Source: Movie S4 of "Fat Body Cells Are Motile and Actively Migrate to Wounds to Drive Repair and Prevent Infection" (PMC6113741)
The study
The authors use a laser to make small wounds in the ventral thorax epithelium of living Drosophila pupae (about 16-18 h after puparium formation), film the healing, and ask what fat body cells do. These giant, dissociated cells lie in the body cavity and are the fly equivalent of vertebrate adipocytes.

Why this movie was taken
To follow actin regulatory proteins in fat body cells after wounding. c564-Gal4, used as a fat body driver, expresses GFP-Ena (green) and Cherry-Fimbrin (red). The epithelium has no marker of its own. The file joins two recordings. Part a: a deep Z-stack projection, with a top-right inset showing a shorter projection restricted to the epithelial layer, cropped to the wound and magnified 1.5x; the circles mark the wound. The arrow is not explained in the legend. Part b: a second recording at higher magnification and time resolution, epithelial layer only. The clock is hours:minutes:seconds and may not run continuously between parts; frame interval not stated. Scale bars 20 µm.

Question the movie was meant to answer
Where and when are Ena and Fimbrin seen in fat body cells after wounding, and what do the cells' shape and edges do?

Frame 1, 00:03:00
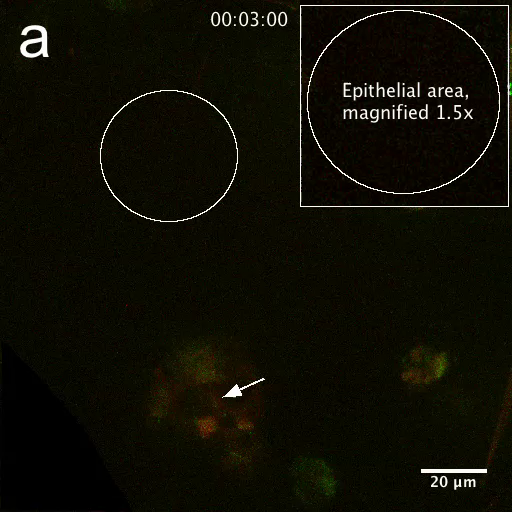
A single-layered epithelium encloses the pupa's thorax, and beneath it lies the hemolymph-filled body cavity, where fat body cells live singly after losing their larval attachments. These giant cells store lipid and, in other work, secrete antimicrobial peptides and other immune factors. A laser wound breaches the epithelium, and the movie asks whether fat body cells respond with their actin machinery. Fimbrin bundles actin filaments, whereas Ena promotes filament elongation at barbed ends, often at protrusive edges. Both are driven by c564-Gal4, so the signal reports where the expressed proteins sit rather than actin itself, and the unmarked epithelium and its wound edge are invisible.

At 3 minutes on the clock, no labelled cell occupies the wound, roughly 40 µm across: it is dark in both the deep projection and the epithelial layer. The arrowed cell, probably a fat body cell of about 35–40 µm, lies some 35 µm beyond the wound margin. Its Ena and Fimbrin are dim and patchy, with dark gaps that are probably lipid droplets, and no enriched edge or protrusion is resolved. The smaller round cells, about 14 µm across, may be hemocytes, where c564 is also active, or just the tops of deeper fat body cells.

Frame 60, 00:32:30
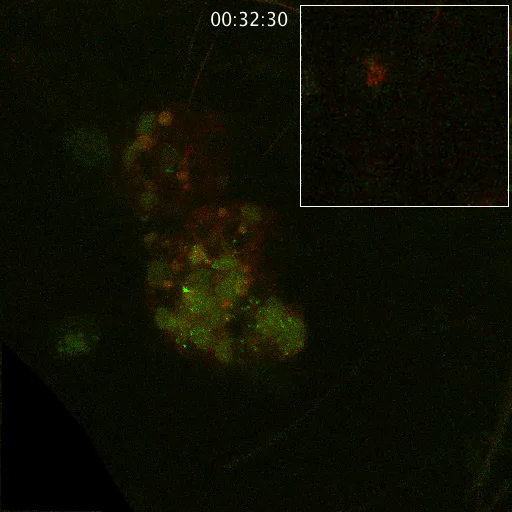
The arrowed fat body cell has travelled to the wound margin, and a second large cell has come into view over the wound itself. The arrowed cell first slips partly out of the imaged depth and returns, with no net approach until about 13 minutes. It then comes forward about 14 µm in 4 minutes, pauses from about 18 to 22 minutes and advances again, its front reaching the margin by about 27 minutes and staying there. Overall it makes about 2 µm/min. In other work unwounded fat body cells swim at about 3 µm/min, driven by actomyosin waves that travel to the rear (PMC12148041), so active swimming is likely, although myosin is unmarked and hemolymph flow may contribute. Its size of about 45–50 µm and its dark, lipid-droplet-like gaps strengthen the fat body identification.

The second cell shows as faint Fimbrin haze over the wound from about 27 minutes and sharpens in place by 31 minutes into a droplet-filled body about 37 µm across. It therefore probably rises from deeper in the body cavity. The two now overlap at their edges as a lobed chain.

Ena sits in patches and bright puncta, strongest in the arrowed cell's trailing lobes, while Fimbrin is more diffuse; neither marks a leading edge or lamellipodium. The epithelial layer holds only a small Fimbrin-rich spot, present since about 6 minutes, before either cell arrived, so perhaps a hemocyte or debris.

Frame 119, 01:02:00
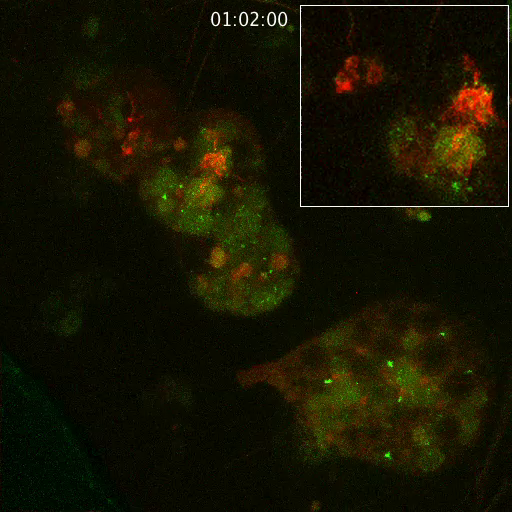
A fat body cell is now building actin-rich protrusions where it meets the epithelial layer beside the wound, probably to grip the tissue and spread into the gap. A Fimbrin patch appears there at about 36 minutes, and by 39 minutes it is a scalloped fan at least 15 µm wide, with Fimbrin ribs behind a nearly continuous Ena rim, as expected of a lamellipodium. By 42 minutes the fan has collapsed into a tapered spike of Fimbrin bundles, about 10 µm long and reaching into the wound area, with Ena puncta near some tips, as expected if Ena elongates filaments that Fimbrin bundles. The spike withdraws by about 48 minutes. Droplet-filled parts of the cell body then press into the epithelial layer, and from 52 minutes branched, then compact Fimbrin clusters form as the cell elongates and edges forward.

The second cell draws apart from the first by 37 minutes but stays beside the wound. From about 50 minutes it forms a smaller Fimbrin cluster on the wound's opposite side, next to the spot that was already there. The wound is still not plugged.

A third large cell, first visible at 54 minutes, extends a broad Fimbrin-containing process, not aimed directly at the wound; it could be a protrusion or a stretched tail. Most Ena puncta remain scattered through the cell bodies.

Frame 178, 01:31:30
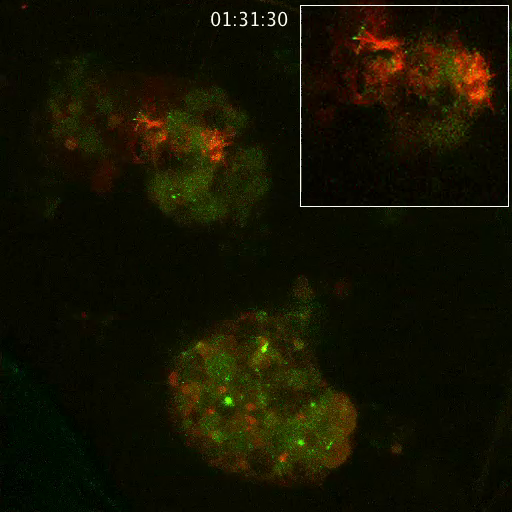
The fat body cell beside the wound now spreads against the epithelial layer. Between 1:02 and 1:17 its compact Fimbrin cluster opens into a broad curved fan with short spikes, and Ena puncta line parts of the outer edge. This is a larger but more broken version of the earlier Ena-rimmed fan, with Ena probably elongating filaments at the rim and Fimbrin bundling them behind. The second cell's Fimbrin spreads toward it as a broad, dim, Ena-poor sheet, and by about 1:16 their signals meet.

The fan then breaks into two spiky foci, one with Ena-tipped bundles near the cell-cell boundary. Between about 1:20 and 1:22 the cell's trailing lobe fades to background, at first with its outline still in place, so it probably tips deeper, out of the imaged depth, rather than being pulled in; contraction of the rear cannot be judged. The two cells may together cover much of the gap, but sealing cannot be judged either.

The third cell leaves the imaged depth by 1:12. A similar cell appears at about 1:15 next to the trailing lobe, then moves away and bends, with Ena in internal clumps. The earlier process therefore led to no visible wound attachment.

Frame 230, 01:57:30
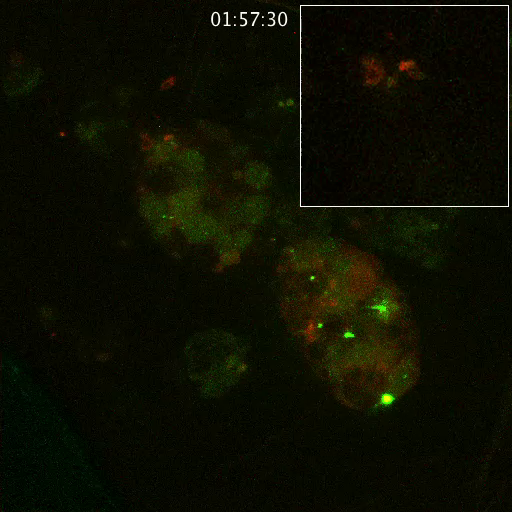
The fat body cell at the wound is now dismantling its actin-rich contact with the epithelial layer. Its two Fimbrin foci draw together into one spiky patch by 1:36, then a compact rosette by 1:40. This rosette dims and breaks up, leaving two small Fimbrin spots by 1:49, less than half the former span and without the Ena-tipped spikes. One lies exactly where a Fimbrin spot sat before any fat body cell arrived, so it is probably that same object uncovered again. The other is new and creeps about 5 µm toward it between 1:45 and 1:57. Actin disassembly and detachment are the likeliest causes: the foci also fade in the deep projection, which argues against a focus shift alone, and other cells stay bright, which argues against general bleaching.

The cell body remains nearby as a rounded, droplet-filled mass, shifting slightly away while the spots stay at its wound-facing end; the new spot could be a last tether. Wound closure may have removed the need to hold on, but the unmarked epithelium cannot confirm this.

The second cell fades from view. Elsewhere, free cells enter and leave the imaged depth; one large arrival carries bright Ena clumps without a visible protrusion, so Ena clustering alone does not mark wound attachment.

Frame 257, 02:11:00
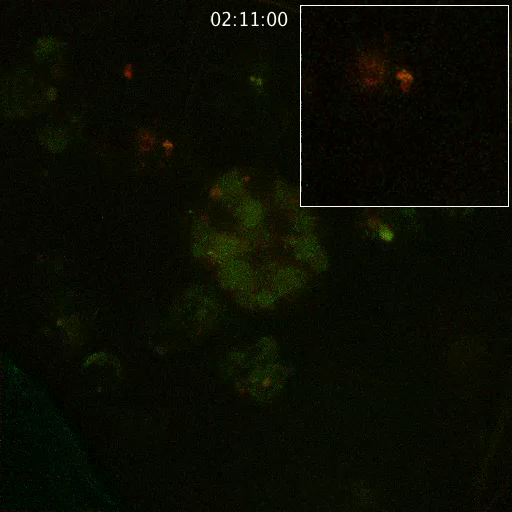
The fat body cell has now let go of the wound site and is moving off. Its rounded, droplet-filled body moves about 20 µm away over 13 minutes, with one brief return at about 2:02. It still touches the two Fimbrin spots at about 2:04, but a gap opens by 2:06 and is roughly 15 to 20 µm by the end. The spots shift by no more than about 2 µm. One occupies the place of the Fimbrin spot seen before the cell came, so it is probably a resident hemocyte or old debris rather than part of this cell. The other, first exposed as the contact broke up, could be an actin-rich fragment torn off and left on the tissue, or a second small cell; a tether is unlikely once the gap has opened.

The departing cell shows no Fimbrin fan and no Ena-tipped spikes, and its Ena is mostly diffuse. It could be swimming actively by actomyosin contraction or carried by hemolymph; these frames cannot separate the two. Closure may have triggered release, but the unmarked epithelium reports nothing about it.

The Ena-clumped cell shifts, bends around 2:04, then leaves the imaged depth by 2:09. Its clumps rearrange within minutes and some reach its edge, but it never approaches the wound.

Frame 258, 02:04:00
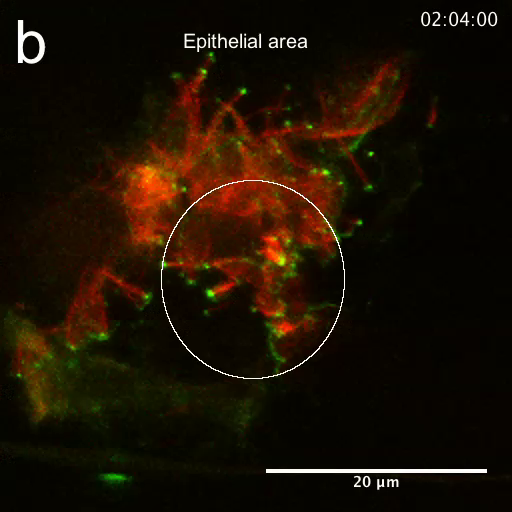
This is a second recording, so the jump from a departing cell to an attached one is not a change in the first cell. Here one or more fat body cells are spread against the epithelial layer, holding an extensive actin-rich contact around and partly across a wound about 17 µm wide. Fimbrin fills a thin, sheet-like area over much of the wound's upper half and surrounding tissue, with bundles several micrometres long radiating from it. Most of the lower half lacks signal, so coverage looks incomplete.

Ena forms discrete puncta at many bundle tips, including a short bundle pointing into the uncovered area. This supports the earlier idea more clearly: Ena probably elongates filaments at the tips while Fimbrin bundles them behind. Spikes also point away from the wound, suggesting that the cell grips or explores surrounding epithelium too.

If both clocks count from wounding, release timing differs between wounds, since the first cell was letting go at 2:04. A single frame cannot show whether these protrusions are advancing or retracting.

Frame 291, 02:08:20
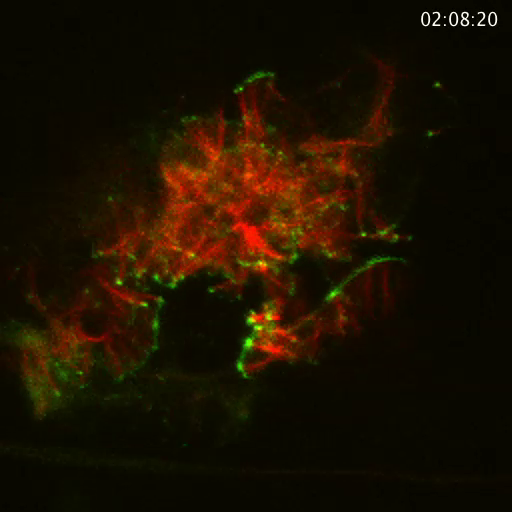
The fat body cell, or cells, are now advancing on the uncovered part of the wound from two sides, with Ena gathered along the advancing edges. The lower flanking lobe beside the wound grows steadily from a narrow Fimbrin wedge into a sheet, moving about 4 to 5 µm in 4 minutes and reaching roughly the wound margin. The facing lobe advances about 2 to 3 µm, mostly after 2:06. The dark gap between them narrows from about 15 to 8 µm but remains open.

Ena changes from scattered tip puncta to nearly continuous lines on these edges, suggesting a shift from spikes toward lamellipodia, where Ena probably sustains filament elongation.

Away from the wound, long spikes retract, a small Ena-rimmed fan forms, and one broad process thins. A dense Fimbrin bundle assembles inside the covered wound area by 2:08, possibly contractile or adhesive. The contact is therefore remodelling quickly rather than simply spreading; epithelial closure remains invisible.

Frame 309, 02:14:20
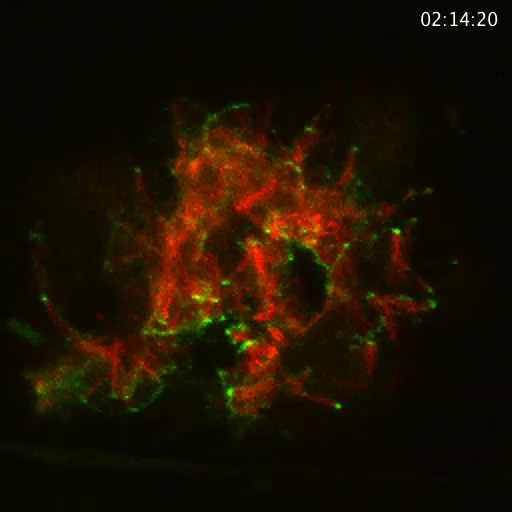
The fat body cell contact is closing over much of the uncovered area, but its advance has switched fronts. From about 2:10 the upper sheet extends roughly 4 to 5 µm into the gap behind an increasingly continuous Ena line, while the facing lobe creeps forward about 1 to 2 µm. By 2:13 Fimbrin-rich spikes and sheet merge into a dense column between them. The main gap shrinks from about 8 to 4 µm across, and an Ena-lined pocket is left beside the column, so coverage remains incomplete.

The flanking lobe does not sustain the advance I described earlier: it stalls, then partly withdraws after 2:12 into spikes and a small Ena-rimmed loop. The dense Fimbrin bundle also disperses by about 2:11, so it was transient, and Fimbrin thins nearby as the column forms. Actin is probably being recycled from older regions to new Ena-rich edges, although local detachment could also cause the thinning. Outlying spikes with Ena tips continue to form and retract, consistent with exploration or temporary grip.

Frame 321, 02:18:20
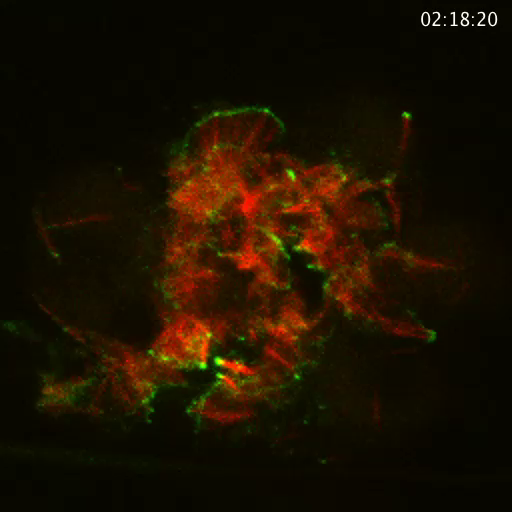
The fat body cell contact is nearly bridging the main gap, though it is still not sealed. By about 2:15:40, the upper sheet and facing lobe meet through Ena-rich edges, leaving a slit beneath them. The flanking lobe, which had been withdrawing, extends again toward this slit. From 2:16, short, thick Fimbrin bundles form in the facing lobe, with bright Ena at the ends abutting the sheet. This could be a cell-cell adhesion or two edges of one cell fusing, but a small separation at 2:18 suggests the junction is not yet stable.

The Ena-lined pocket narrows until about 2:15:40, then stalls. The Fimbrin column beside it breaks into patches, so it was another transient assembly.

On the side opposite the gap, a small, changeable protrusion broadens after 2:16 into a fan with radial Fimbrin ribs and a continuous Ena rim, strong evidence for a lamellipodium. The cell is therefore also spreading outward, probably to widen its hold on the epithelium, while outlying spikes keep turning over.

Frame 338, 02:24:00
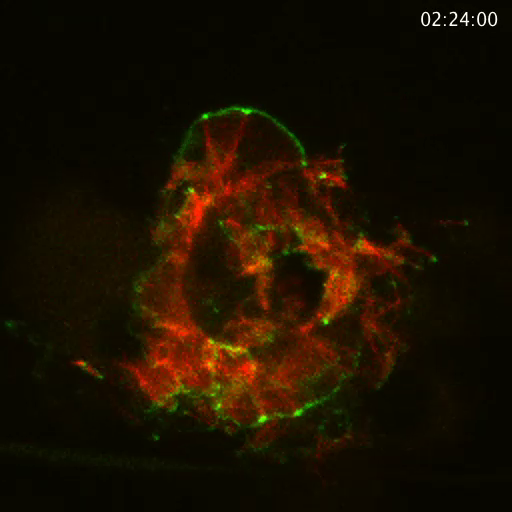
The fat body cell contact closes its main gap and then reorganises from an irregular sheet into a Fimbrin-rich ring, probably anchoring the cell mass around its edge. The upper sheet and facing lobe join across most of the slit by 2:20; a small hole lingers to about 2:22:40 and is filled by 2:23:20. Their Ena-tipped bundles vanish as they join, so they were probably transient contacts, though cell-cell adhesion and self-fusion remain indistinguishable.

From about 2:21, Fimbrin clears from the contact's centre while thickening around it. The Ena-lined pocket rounds up and widens rather than closing, separated from the cleared area by a narrow Fimbrin strand. Central actin may be disassembling, or the membrane may be lifting out of the thin imaged layer; clearing need not mean lost coverage. The ring's brightest part lies at or just inside the wound outline marked at 2:04, so the cell mass probably concentrates actin where it meets the wound margin; whether the margin has since moved cannot be seen.

The outward fan narrows until 2:20, then broadens behind a continuous Ena rim, and the facing lobe gains a similar rim on its outer edge. Long lateral spikes mostly retract, suggesting a shift from exploration to broad lamellipodial spreading.

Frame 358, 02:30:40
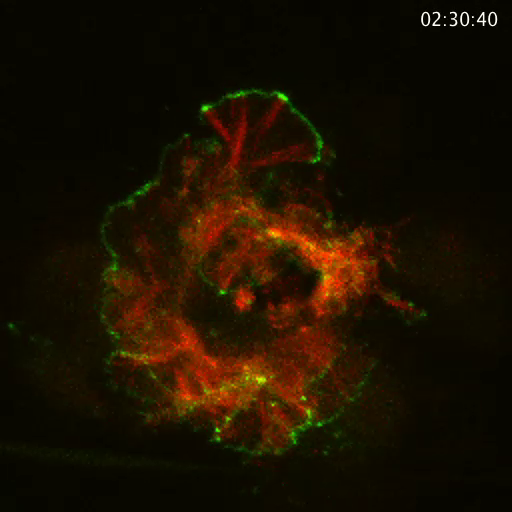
The fat body cell mass is widening its grip on the epithelium with broad lamellipodia while renewing protrusion into its cleared centre. On the wound side bordering the cleared area, a small Ena-rimmed loop appears by about 2:27 and merges with neighbouring lobes into a long scalloped front by 2:30. The facing lobe's outer edge withdraws slightly, then from 2:28 pushes out a fan with radial Fimbrin ribs. The older fan splits between two ribs from about 2:28:40, its Ena rim interrupted by a notch that is deepest around 2:29:20, and a continuous rim re-forms across it by about 2:30; its ribs often end at bright Ena spots, as expected if Ena elongates filaments that Fimbrin bundles.

Inside the ring, the Fimbrin strand breaks by about 2:26, so it was no lasting partition. An Ena-edged flap then extends inward from the upper sheet, led by a bright Ena point, and a Fimbrin clump lies just beyond it. The dark pocket shrinks but persists. The flap could be closing a real opening or sliding over actin-poor membrane; faint haze in the cleared area favours the latter there. Lateral spikes mostly shorten, although one persists or re-forms.

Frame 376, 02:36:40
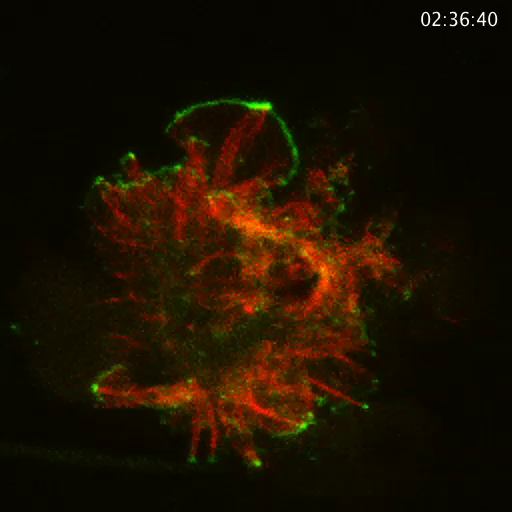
The fat body cell mass is converting much of its sheet-like contact into radial Fimbrin bundles, and on one flank it has begun letting go. The long scalloped front first holds or edges slightly outward, but its Ena line breaks into beads by about 2:32. Fimbrin behind it then gathers into separate ribs by 2:34, and by 2:36 only thin, Ena-poor strands remain along its middle. Losing Ena probably ends filament elongation there, leaving bundles as the membrane between them retracts or lifts off the epithelium. The facing lobe follows a similar course: its fan gives way after 2:34 to spikes with Ena tips. The ring is therefore not a lasting anchor.

The older fan persists instead, shifting sideways while its ribs thicken and Ena concentrates at one main rib's tip, so protrusion is regulated locally.

Centrally, the flap loses its Ena-edged front and joins the Fimbrin clump by about 2:35. The pocket shrinks but stays dark, while growing Ena haze in the cleared area supports membrane being there.

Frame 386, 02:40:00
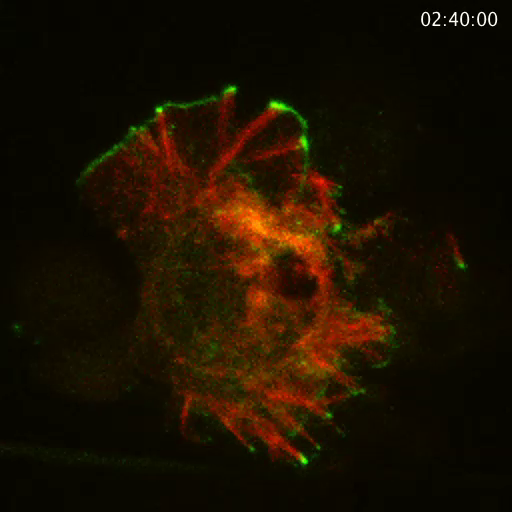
The fat body cell mass finishes releasing one flank while extending lamellipodia beside it, so its grip on the epithelium is being redistributed rather than lost everywhere. On the withdrawing flank, the thick corner bundle loses its Ena tip by about 2:37:40 and fades within a minute; the thin strands also go, leaving a smooth, concave edge without Ena. This fits the earlier idea that Ena loss precedes retraction.

The older fan meanwhile widens and joins its neighbouring lobe under a nearly continuous Ena rim by 2:38:20. By 2:40 this rim has split between two ribs, and its main ribs end at bright Ena spots, probably sites of concentrated filament elongation or bundling. On the opposite flank, an Ena-rimmed lobe appears around 2:38:20 and becomes spiky within two minutes, another quick lamellipodium-to-bundle conversion.

Centrally, Fimbrin haze in the cleared area brightens until about 2:39, then begins to thin by 2:40, though it stays well above the level outside the cell, which favours cell coverage there. The pocket stays dark and looks rounder, so its earlier shrinkage was not steady closure.

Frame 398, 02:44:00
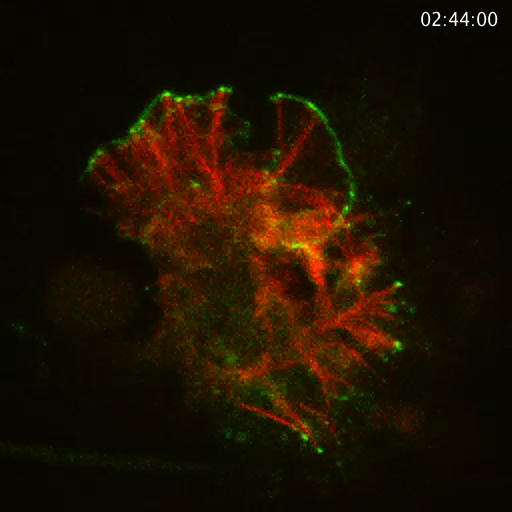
The fat body cell mass is splitting its broad fan into two fronts, one still spreading and the other stiffening with bundles. From about 2:41 the membrane between two main ribs draws back into a deepening cleft, its floor marked only by Ena puncta. Beyond the cleft, the thick rib thins and its bright Ena tip gives way to a smooth, continuous rim, which advances by roughly the width of the dark pocket. This reverses the usual bundle conversion, so actin can probably shift from parallel bundles back to a broad lamellipodial network. The other front barely advances, gaining ribs and Fimbrin behind a beaded Ena edge.

On the opposite flank, a brief Ena-rimmed sheet at 2:41–2:42 breaks into sparse, branching bundles as the margin withdraws. Ena puncta lie just outside it, perhaps in retraction fibres. The outlying spike also disappears.

Centrally, an Ena arc appears around 2:43:20 and vanishes; by 2:44 Ena lines the pocket's upper edge, possibly renewed protrusion, but the pocket remains open to view.

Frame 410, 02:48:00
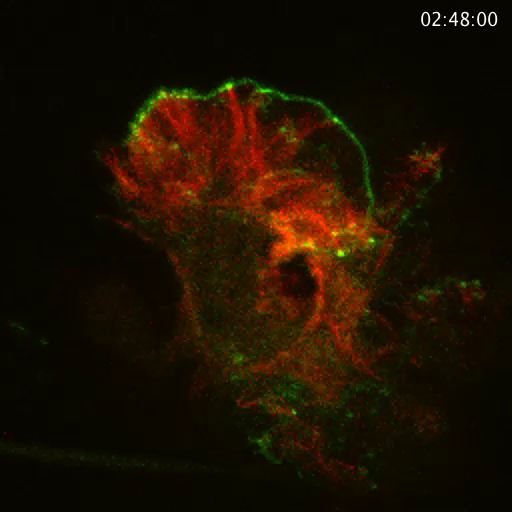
The fat body cell mass heals the split in its broad fan: the bundled front stops stiffening and spreads into the cleft. Ena gathers along that front's cleft-facing side by 2:45:20, and this edge sweeps sideways until the outer margins meet at a bright Ena knot around 2:46:40. The division I described was therefore temporary.

Behind the joined rim, the old Ena-lined edge keeps advancing across the Fimbrin-poor sheet until about 2:47:20, then breaks into patches as Fimbrin ribs enter that region. One lamella probably slides over another; fusion or two cells overlapping cannot be distinguished.

The fan's far end shrinks back, leaving Ena-poor spikes, and the smooth concave flank below moves further inward. Opposite, the thick Ena-tipped bundles break down. Faint Ena-edged protrusions appear well beyond them; one becomes a Fimbrin spike by 2:47:20, then splays. Adhesion is thus probably still being tested outward on this side. The pocket stays dark despite Ena along its upper edge.

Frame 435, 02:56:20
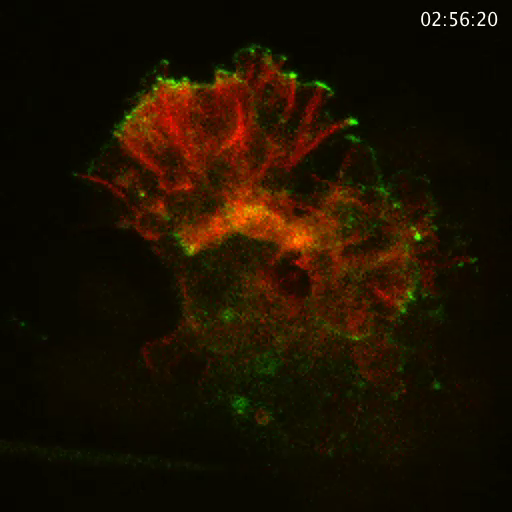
The fat body cell mass converts its broad Ena-rimmed lamella into radial bundles, while shifting new spreading to the neighbouring flank. At 2:49–2:51 thick Fimbrin ribs grow through the previously Fimbrin-poor sheet to bright Ena spots on its smooth rim. By 2:52 the rim is breaking up between ribs, and by 2:54 the membrane has drawn back, leaving Ena-capped spikes. Unlike the earlier corner bundle, these keep Ena after the sheet retreats, so sheet retraction need not follow complete Ena loss. A thin Ena-edged sheet returns beside the last spike by 2:55.

On that flank, separate protrusions merge by about 2:53 into a wide, ragged lobe with short ribs and Ena puncta. Beyond the lower border, the bundles disperse, suggesting grip is being relocated.

Centrally, Fimbrin and Ena condense into a thick arc along the cleared area's upper border. Its Ena-edged end reaches slightly inward after 2:52, perhaps one lamella overlapping another. The Fimbrin wall around the pocket thins, but the pocket remains dark.

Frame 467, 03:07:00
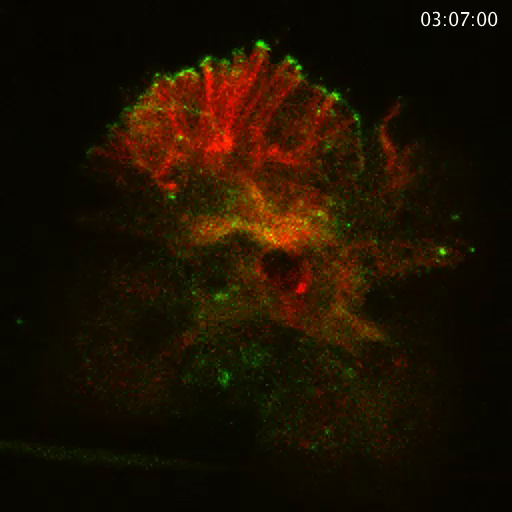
The fat body cell mass consolidates its grip into one radial fan while giving up the neighbouring flank. By 3:00 a thin, Fimbrin-poor sheet bridges the fan and that flank behind a long, smooth Ena line, as expected if Ena-driven elongation runs ahead of bundling. The line holds until about 3:02, then fragments by 3:03:20. The fan's side of the sheet gains Fimbrin ribs and joins the fan under a renewed Ena rim; the rest withdraws, leaving an Ena-poor strand outside, probably a retraction fibre. The flank's once-rounded border becomes concave between narrow processes, one keeping bright Ena spots, suggesting tension between remaining attachments.

Within the fan, finer ribs end at Ena spots, and several converge on a Fimbrin-rich focus by 3:07, possibly a site of contraction or adhesion.

Centrally, the thick arc first curves around the cleared area, then thins and flattens after 3:03, so it was transient too. The pocket stays dark and round, gaining a Fimbrin spot on its margin; such persistence makes a lipid droplet or trapped object as plausible as an opening.

